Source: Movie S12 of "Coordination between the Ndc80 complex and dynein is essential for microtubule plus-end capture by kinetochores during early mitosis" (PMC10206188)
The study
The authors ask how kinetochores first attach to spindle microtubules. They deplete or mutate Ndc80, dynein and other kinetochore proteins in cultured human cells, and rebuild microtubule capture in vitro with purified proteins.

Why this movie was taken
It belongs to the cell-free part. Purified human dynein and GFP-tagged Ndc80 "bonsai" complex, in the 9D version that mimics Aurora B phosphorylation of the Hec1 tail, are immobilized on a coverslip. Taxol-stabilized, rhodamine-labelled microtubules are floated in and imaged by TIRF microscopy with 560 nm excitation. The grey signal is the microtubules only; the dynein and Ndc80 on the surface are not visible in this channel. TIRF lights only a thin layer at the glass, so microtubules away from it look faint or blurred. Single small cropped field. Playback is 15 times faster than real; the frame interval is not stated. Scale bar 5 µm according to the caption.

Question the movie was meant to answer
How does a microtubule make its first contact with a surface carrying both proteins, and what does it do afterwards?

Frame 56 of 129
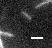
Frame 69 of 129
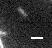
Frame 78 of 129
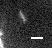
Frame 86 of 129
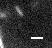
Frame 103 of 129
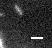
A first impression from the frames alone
Third microtubule steps backward and turns, with its leading half looking loose beforehand. Frames: in the two exposures before the slip (69, 74) the leading half is broad and diffuse while the rear end is narrower. The filament then appears about 2 µm back, turned by about 15°, and sharper. Established: anchored dynein should move a given filament with a constant leading end, so a reversal is not expected from the motor alone. Inference: grip near the leading end may have failed first, leaving the shaft to fluctuate about a few rear contacts. It was then partly released, diffused within the lit layer and was re-caught with the same leading end. This state between transport and loss could be where a weak non-motor binder such as Ndc80-9D matters, but its role is not visible here.

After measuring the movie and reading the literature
A gliding microtubule slips back once, then resumes
On glass carrying dynein and a weakly binding form of Ndc80, one short microtubule (one slip in about 138 tracked steps over five movies) jumped back and sideways by a little under 1 µm and turned about 16 degrees within two seconds, then glided on in its original direction; the blurred front said to precede this is not in the pixels.

One microtubule in this movie slips backward once. The slip is real but smaller than described, the warning sign said to precede it is absent, and its cause is untested: no file here has faster frames, polarity marks or enough gliding on each surface.

The movie contains 31 exposures two seconds apart. A rod fit follows the third, short filament. It glides up and left by 0.9 to 2.5 pixels per exposure. Between frames 77 and 78 its centre moves 5.8 pixels, mostly backward, partly sideways, and it turns 16 degrees. It then runs 4.2 and 2.4 pixels forward, stalls and later vanishes. Neighbouring filaments stay put to half a pixel in both axes, where an implanted jump was read back clearly.

The pixel is 0.16 µm (movie S11 agrees), so the bar is about 2 µm, not 5. The slip is 0.93 µm in all, about 0.85 µm along the filament.

The broad leading half was tested twice. Leading and rear widths agree within error before the slip, while an implanted broad end was recovered. A model-free ratio shows the last exposure before the slip a little blurrier along its whole length, but a stalled exposure with no slip is as blurred. The rear end moved further than the front, and the two positions share no point on the shaft, which argues against one rigid rear anchor, not against flexible or exchanging contacts.

My reading, about 55%, is a brief release and re-capture of a weakly held filament. A Brownian estimate favours 0.1-0.3 s of freedom; a full two seconds would leave it this close and aligned in only 1.4% of draws. The chief rival, about 33%, is diffusion on weak contacts without release. The return step, about 20 µm/min against a mean near 8, suits that rival. A replacement filament, about 6%, gains a little from a 2.4-SE length difference and 12% higher intensity across the gap.

The count is one slip in about 138 tracked steps, none in four other movies. It says nothing about whether dynein alone differs.

Surface-bound Ndc80 is known to let a microtubule diffuse sideways-bound under kinesin (PMC6459870), and motors under gliding filaments to detach and rebind (PMC6510761). What is left is one example with dynein and Ndc80-9D. The source paper counts landings and plots speeds; I found no slip in the passages searched, Figure 6 or Figures S5 and S6. It is an ordinary single event; faster, polarity-marked imaging on each surface would decide whether Ndc80-9D matters.

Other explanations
A. Loosely held diffusion on weak, exchanging contacts (Ndc80-9D or weakly bound dynein) without full release, about 33%. For: surface-bound Ndc80 allows lateral microtubule diffusion (PMC6459870); small turn; fast return step; slightly blurrier e17. Against: sideways part and lack of a shared pivot, though compliant or exchanging tethers escape that test. Ndc80 is invisible in this channel.
B. Leading grip fails first while rear contacts hold (first reader), about 4%. Against: no selective leading-half broadening, with an implant test that would detect it; the rear end moved 7 px, the leading end 4.8.
C. A different filament replaced it, about 6%. For: fitted length 10.3±.3 then 11.3±.3 (about 2.4 SE apart) and intensity up 12%. Against: e18 length matches the other exposures (10.9-11.4), and place, angle and direction agree within 2 s; intensity rises slowly throughout, 3,460 to about 5,000.
D. Stage jump or splice, below 1%: two-axis registration with implant control.
E. Active plus-end-directed stepping, about 1%: one isolated step with a large sideways part.

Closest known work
Nearest opened: PMC6459870 (passages). CENP-E kinesin plus Ndc80 on surfaces: Ndc80 adds friction to gliding, surface-bound Ndc80 supports diffusion of laterally bound microtubules, each Ndc80 holds under 0.5 s. Same: motor plus weak diffusing binder. Differs: kinesin, not dynein; 'wild-type' Ndc80, not 9D; no single slip like this in the passages read. Left as new: only one example with dynein plus 9D, mechanism untested.
PMC6510761 (passages): kinesin gliding; motors detach and re-attach, the filament fluctuates. Differs: no Ndc80, not dynein.
PMC3424228 (abstract opening only, not opened): theory of filament stepping and motor number.
PMC10206188 (source): same assay, slip not described.
Classical microtubule diffusion on dynein and swivelling on single motors are recalled knowledge, not retrieved.

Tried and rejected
Leading-half broadening: rod fit with separate end widths, simulated even rods, implanted broad end, and a model-free flux ratio; not selective for the leading half or for the slip. Stage jump: x-edge test (too insensitive in y), then two-axis registration with implant. Single rigid pivot: line crossing with noise draws. Full 2 s of free diffusion: 1.4% of draws end this close and aligned. S12 as a crop of S9, S10 or S11: no consistent match. Strict tracker gave few tracks; a permissive one was added; both found the S12 slip and no other. Rate comparison between surfaces: underpowered, not used.

